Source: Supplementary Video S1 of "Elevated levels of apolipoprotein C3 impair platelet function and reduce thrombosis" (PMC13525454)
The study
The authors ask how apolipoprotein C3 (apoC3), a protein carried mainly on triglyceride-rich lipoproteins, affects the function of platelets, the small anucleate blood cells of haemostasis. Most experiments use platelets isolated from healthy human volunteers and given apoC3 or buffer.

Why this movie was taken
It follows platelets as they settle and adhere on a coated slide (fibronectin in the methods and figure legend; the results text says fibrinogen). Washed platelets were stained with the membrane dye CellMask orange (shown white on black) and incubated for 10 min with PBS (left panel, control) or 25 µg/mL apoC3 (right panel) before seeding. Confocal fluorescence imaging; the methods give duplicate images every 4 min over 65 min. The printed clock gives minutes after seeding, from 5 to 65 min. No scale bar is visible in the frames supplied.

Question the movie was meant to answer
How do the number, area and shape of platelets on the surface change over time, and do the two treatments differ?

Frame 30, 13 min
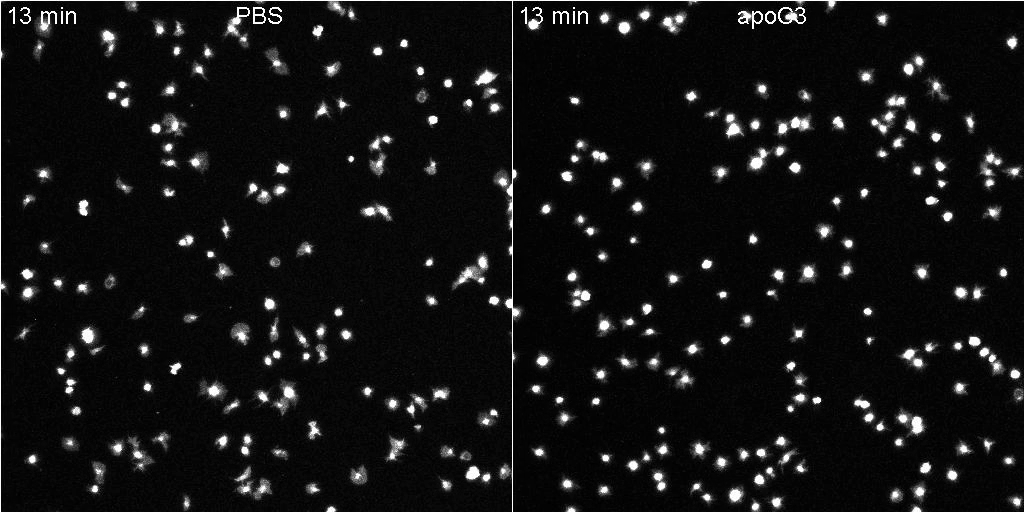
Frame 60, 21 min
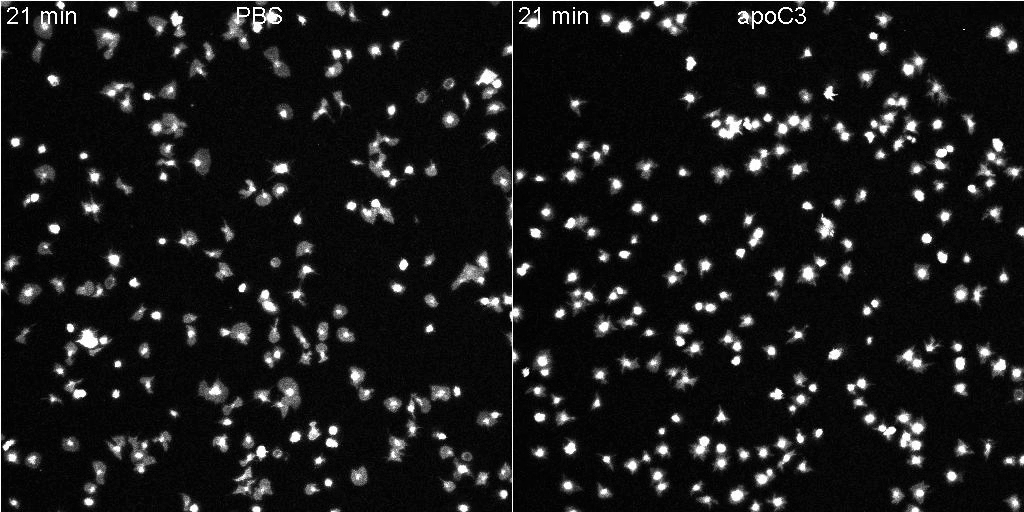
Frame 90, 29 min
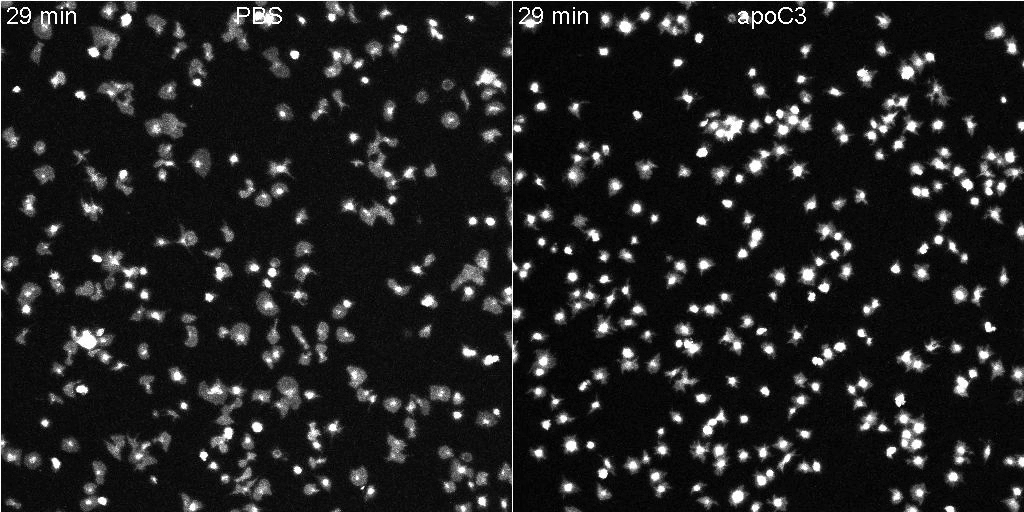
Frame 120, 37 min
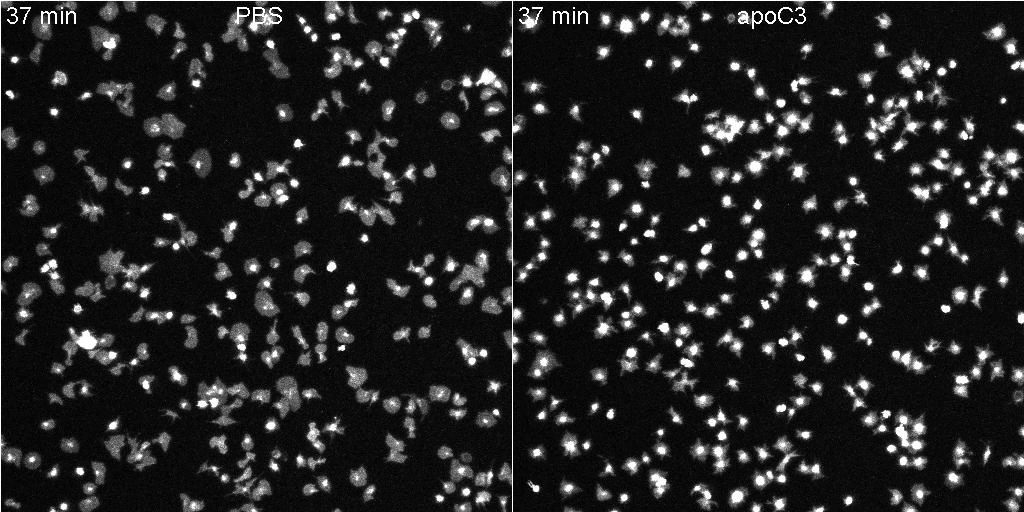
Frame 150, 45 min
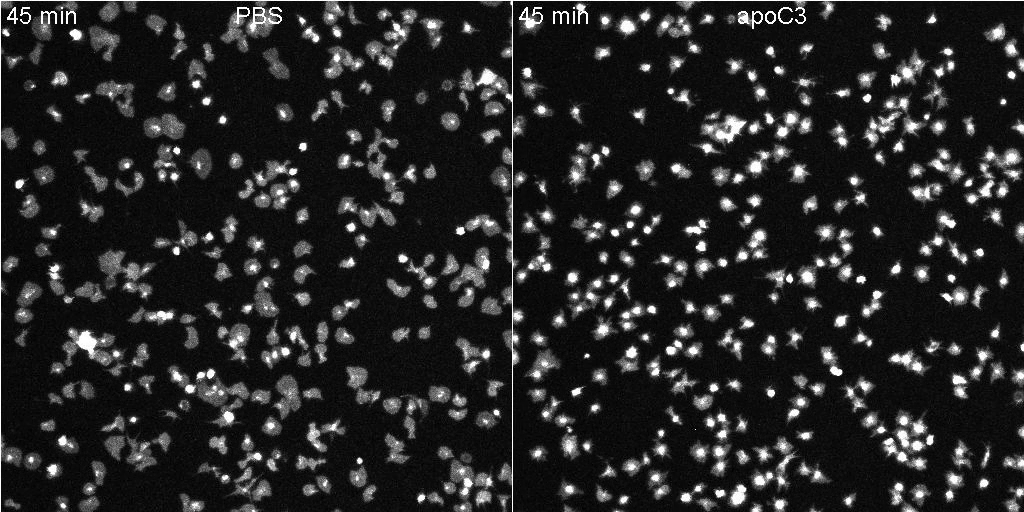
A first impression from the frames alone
Widening of the footprint is uncoupled from flattening of the centre under apoC3. ApoC3 platelets attach, make spikes and nearly reach the control footprint, but about 60% keep an intensely bright body at 65 min against about 12% of controls. Spreading is usually scored as area alone, which would nearly miss this difference. It implies that edge extension and central membrane delivery or dome collapse can be regulated separately. A slow integrin-to-Rac/Arp2/3 step is one guess; weak adhesion under the cell body or altered cortical tension are others.

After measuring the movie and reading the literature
ApoC3 platelets widen but keep bright centres
In one filmed field, 75 of 82 isolated platelets given apoC3 still had a dense, bright centre at 65 minutes against 26 of 74 untreated ones, and this held even for platelets that had spread equally wide.

Platelets landing on an adhesive surface push out spikes, fill them in with thin sheets and empty their thick middle outward. The first reader proposed that apoC3 leaves widening nearly normal while the middle stays bright. The retained middle is clear; the normal footprint is less certain, and cause and height are untested.

At 65 min a bright core remains in 26 of 74 isolated controls and 75 of 82 apoC3 platelets; among those wider than the control median, 11 of 37 and 38 of 38. Looser shape filters do not change this. Twenty minutes after landing the core is kept by 27 of 49 controls and 57 of 57 treated platelets, at areas not significantly different. Many tracks end early, but log-rank chi2 for core loss is 57.

The footprint evidence is mixed. Fixed thresholds give ratios of 0.91-0.92, with intervals spanning 1. Subtracting the glow expected around bright cores lowers treated areas to 0.79 or 0.66 of control, both significant. That correction removes too much, since its template contains real cell edge, but a real deficit cannot be excluded. Automatic thresholds also show one, partly because bright bodies raise them. The uncoupling survives in a narrower form: among platelets still wide after subtraction, 31 of 35 treated and 10 of 49 controls keep the core.

Imaging differences are unlikely but open. Late landers are equally bright in both panels, yet core pixels saturate, focus offset is unrecorded, and core/rim contrast loses significance at the highest threshold. There is one field per arm and the other movie shows mouse vessels, so nothing tests replication.

In controls, widening precedes core loss in 24 of 32 tracks with both events, and treated cores do shrink slowly. A delay late in the ordinary sequence is therefore enough. The paper's filopodia, actin rings and VASP change fit a lamellipodial stall, and Cyfip1-null platelets stop at a similar phase. Retained granules or canalicular membrane could equally brighten the centre.

The paper reports lost lamellipodia, smaller size and less coverage; no centre measure appears in the passages read. Figure 7 could not be opened, and the supplement shows no spreading.

Verdict: a strong, ordinary-looking spreading stall. What is new is a count of retained centres in wide platelets. A z-stack with granule and canalicular markers, across donors, would decide its meaning.

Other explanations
(a) Bright core is retained internal membrane (canalicular system, granules, wrinkled membrane) rather than height. About 25% as sole cause, may coexist. For: a CellMask study attributes bright centres to these; apoC3 impairs degranulation (S5 CD62P plots). Against: nothing decisive; untestable here.
(b) Focus, gain or staining difference. About 10%. Against: platelets landing at or after 53 min are equally bright (n=24 and 30, core 100% in both); background 13 in both at 65 min; edge gradients 28 vs 30 at the low threshold. For: edge gradients differ more at higher thresholds (26 vs 31, 22 vs 32); rims brighter in apoC3 by depth profile; z offset unrecorded; cores saturate; core/rim ratio differs at the low threshold (1.72 vs 2.33, p=3e-6) but not at the highest (1.46 vs 1.58, p=0.24).
(c) Halo inflates apoC3 footprints. Likely in part; it weakens equal area but not core retention in wide cells. Profiles 1-2 px inside the edge match in cells of at least 180 px.
(d) Later landing. Rejected by landing-aligned tracks.
(e) One-field or one-donor chance. About 5%.

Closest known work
Nearest: PMC10886774 (opened): membrane-stained platelets scored in five spreading phases; Cyfip1-null platelets reach only phase 4 (premature lamellipodia). Same kind of stall; genetic, fixed samples, no centre measure seen. What is left as new: the live, landing-aligned count of retained bright centres in wide platelets under apoC3.
PMC13525454 (source, passages read): same movie and lamellipodial defect, no centre measure found.
PMC4776100 (opened): CellMask bright centres attributed to granules, canalicular system or wrinkled membrane; no inhibitor comparison seen.
PMC8616354 (opened): oxLDL lowers area and lamellipodia and raises filopodia; phase contrast.
PMC7281675 (opened): filopodia-to-lamellipodia transition is partial on fibrinogen; restored by manganese or thrombin.
PMC12355061 (opened): height and skewness of confined platelets; fewer flat lamellipodia, maximum height not significantly changed.
PMC10877441 (opened): blebbistatin does not change spread area.
PMC5500533 (opened): height maps of spread platelets; arachidonic-acid platelets are taller.
PMC6127106 (opened, no match for 'spreading'): apoA-IV binds alphaIIb-beta3.

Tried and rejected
Rejected: drift (at most 0.6 px between timepoints); later settlement; core cut-off dependence (sign stable); shape-filter selection; single-corner effect; bleaching or staining loss (late landers equally bright). Went against or only partly supported the reading: halo-subtracted areas (ratio 0.79 and 0.66); Otsu, Li, isodata and Yen areas lower in apoC3; core/rim ratio not different at the highest threshold; edge sharpness higher in apoC3 at higher thresholds; apoC3 cores slowly shrinking, so not an arrest; core loss after widening in controls too.

